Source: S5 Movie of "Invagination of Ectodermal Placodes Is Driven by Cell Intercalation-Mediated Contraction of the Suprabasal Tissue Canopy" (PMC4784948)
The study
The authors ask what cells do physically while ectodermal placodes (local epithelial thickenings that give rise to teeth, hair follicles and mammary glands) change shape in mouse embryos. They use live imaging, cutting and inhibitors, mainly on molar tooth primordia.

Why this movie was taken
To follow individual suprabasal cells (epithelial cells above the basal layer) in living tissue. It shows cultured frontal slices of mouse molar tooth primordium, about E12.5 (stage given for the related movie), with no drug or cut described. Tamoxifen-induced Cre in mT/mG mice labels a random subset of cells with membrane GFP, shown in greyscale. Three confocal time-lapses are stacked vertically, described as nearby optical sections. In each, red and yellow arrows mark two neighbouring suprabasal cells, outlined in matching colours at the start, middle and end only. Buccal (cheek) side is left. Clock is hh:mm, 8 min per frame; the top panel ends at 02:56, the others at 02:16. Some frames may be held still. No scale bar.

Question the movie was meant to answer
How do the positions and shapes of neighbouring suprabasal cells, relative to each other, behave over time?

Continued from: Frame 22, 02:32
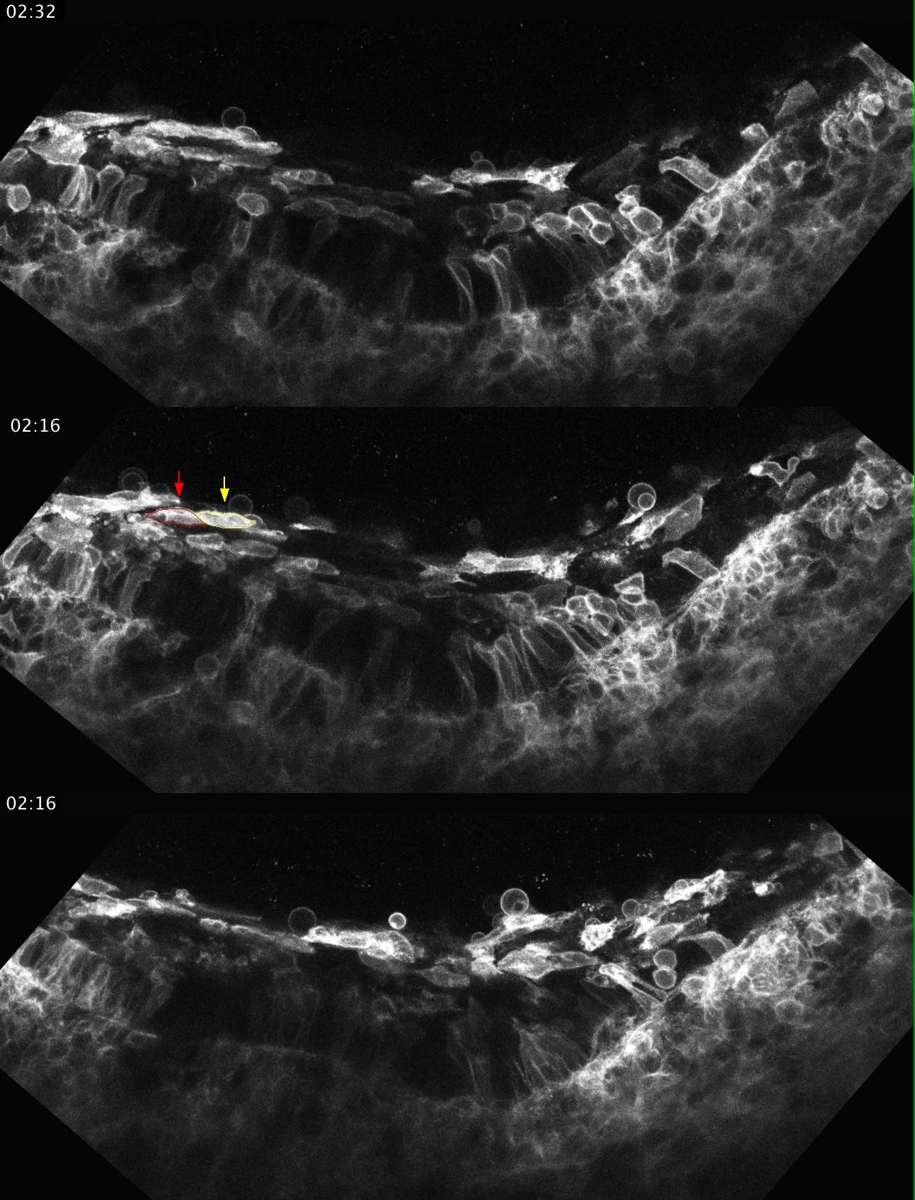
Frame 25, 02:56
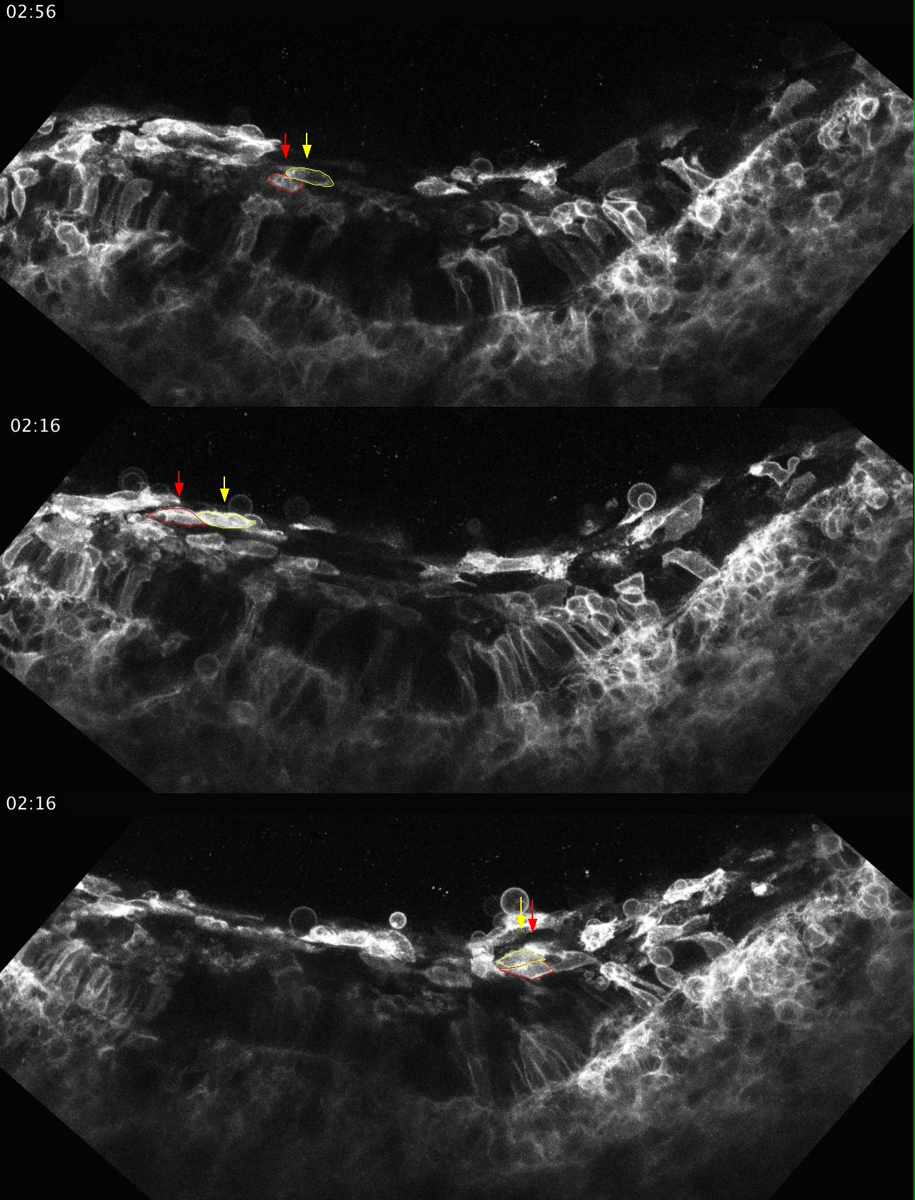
The top pair of suprabasal neighbours ends clearly overlapped, so the intercalation reading gains support. About half of the buccal cell now lies beneath its lingual neighbour, covering some two-fifths of that neighbour's length, up from a tip contact at 01:20 and an end-to-end meeting at the start. Their centres are only about half as far apart as at first. Both cells are also slightly shorter, so shape change contributes. The bottom pair, outlined at 02:16, lies fully stacked, while the middle pair overlaps only at its tips. Neighbour sliding is therefore gradual and uneven. The two flanks have drawn some 8 to 9% closer and tilted toward each other by a few degrees, as a shortening upper layer would predict, though the basin floor shows no obvious deepening.

In the top slice, the lingual daughters flatten from spheres into angular, packed profiles, as expected after mitosis. The cell beneath them becomes a sphere at 02:40 and is smaller at 02:48, perhaps dividing out of plane. The rounded cell at the buccal edge gives two bodies, and a round, probably mesenchymal cell beneath the buccal epithelium pinches at 02:56. The goblet-shaped buccal cell's head is now a flat lens in the suprabasal layer, then turns ragged, fitting delamination rather than mitosis. Farther up the lingual slope, the non-rounding cell's upper end thins and forks, fitting traction or active protrusion.

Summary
The molar primordium is a stratified epithelium whose basal cells hold the mesenchymal border while suprabasal cells rearrange above them. Over two to three hours, suprabasal neighbours slid slowly and unevenly. The bottom pair went from partial overlap to nearly full stacking by its own clock 01:04. The top pair passed from end-to-end contact, through shortening of the buccal cell and tip overlap by about 01:00 to 01:20, to overlap of half the buccal cell by 02:56. The middle pair overlapped only at its tips by 02:16. Such sliding shortens and thickens the layer.

As this happened, the flanks drew together by some 8 to 9% of the distance between them in all three slices and tilted toward each other by a few degrees, least clearly in the bottom slice. The floor hardly moved deeper relative to them. Opposite movements of the two flanks cannot come from realigning the image, but the movie alone does not show which cells generate the force.

Lingual basal cells kept their feet on the border while upper ends leaned inward. Others rounded from about 01:04 and divided from 02:00. A tall buccal cell moved its head into the suprabasal layer. The top picture was held from 01:12 to 01:28, so from then until 02:32 it shows the same divisions 16 to 24 minutes later than the middle slice by its clock.

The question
Neighbouring suprabasal cells move closer and slide over one another, as expected for intercalation in the vertical plane. In the bottom pair the upper, originally lingual cell shifts by half its length while its partner stays, so overlap is not just shortening; by 02:16 its centre lies slightly buccal to its partner's, reversing their order. In the top pair the centres end about half as far apart. The middle pair gains little overlap although its centres approach. Shape changes too: the buccal cell of the top pair and the lower cell of the bottom pair shorten first and partly re-lengthen later. The answer is clear for two pairs but partial for the tissue: there are only three pairs, outlined at few times, the bottom outline at 01:04 leaves out a thin process, and movement out of plane is possible.

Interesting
1. The whole section converges. The middle pair is carried lingually with the buccal flank, and the bottom pair's upper cell moves buccally. Published work from the same group attributes this to contraction of the suprabasal layer, transmitted to the basal lamina by anchored basal cells (PMC5379028). Confidence in convergence is high, in its cause moderate. Tracking cells in 3D, and cutting the suprabasal layer, would test it.

2. At least three lingual basal cells divide within minutes of each other, with daughters lying across the layer, and a labelled buccal cell divides too. Vertical divisions are enriched in this placode and needed for stratification (PMC4760321), yet blocking proliferation does not stop invagination (PMC5379028), so division probably supplies cells rather than bending the tissue. Daughter fate remains uncertain; lineage tracing would settle it.

3. Cells also enter the upper layers without dividing. A buccal cell forms a goblet, thins its stem to a neck and becomes a lens in the suprabasal layer. Leaning cells on the inner lingual flank push their tips over more central neighbours, and one farther up the slope thins and forks. In related placodes, outer cells crawl over central neighbours using inward protrusions that need Arp2/3 (PMC7217937), so crawling competes with being pulled. Imaging F-actin in the tips and inhibiting Arp2/3 could separate the two.

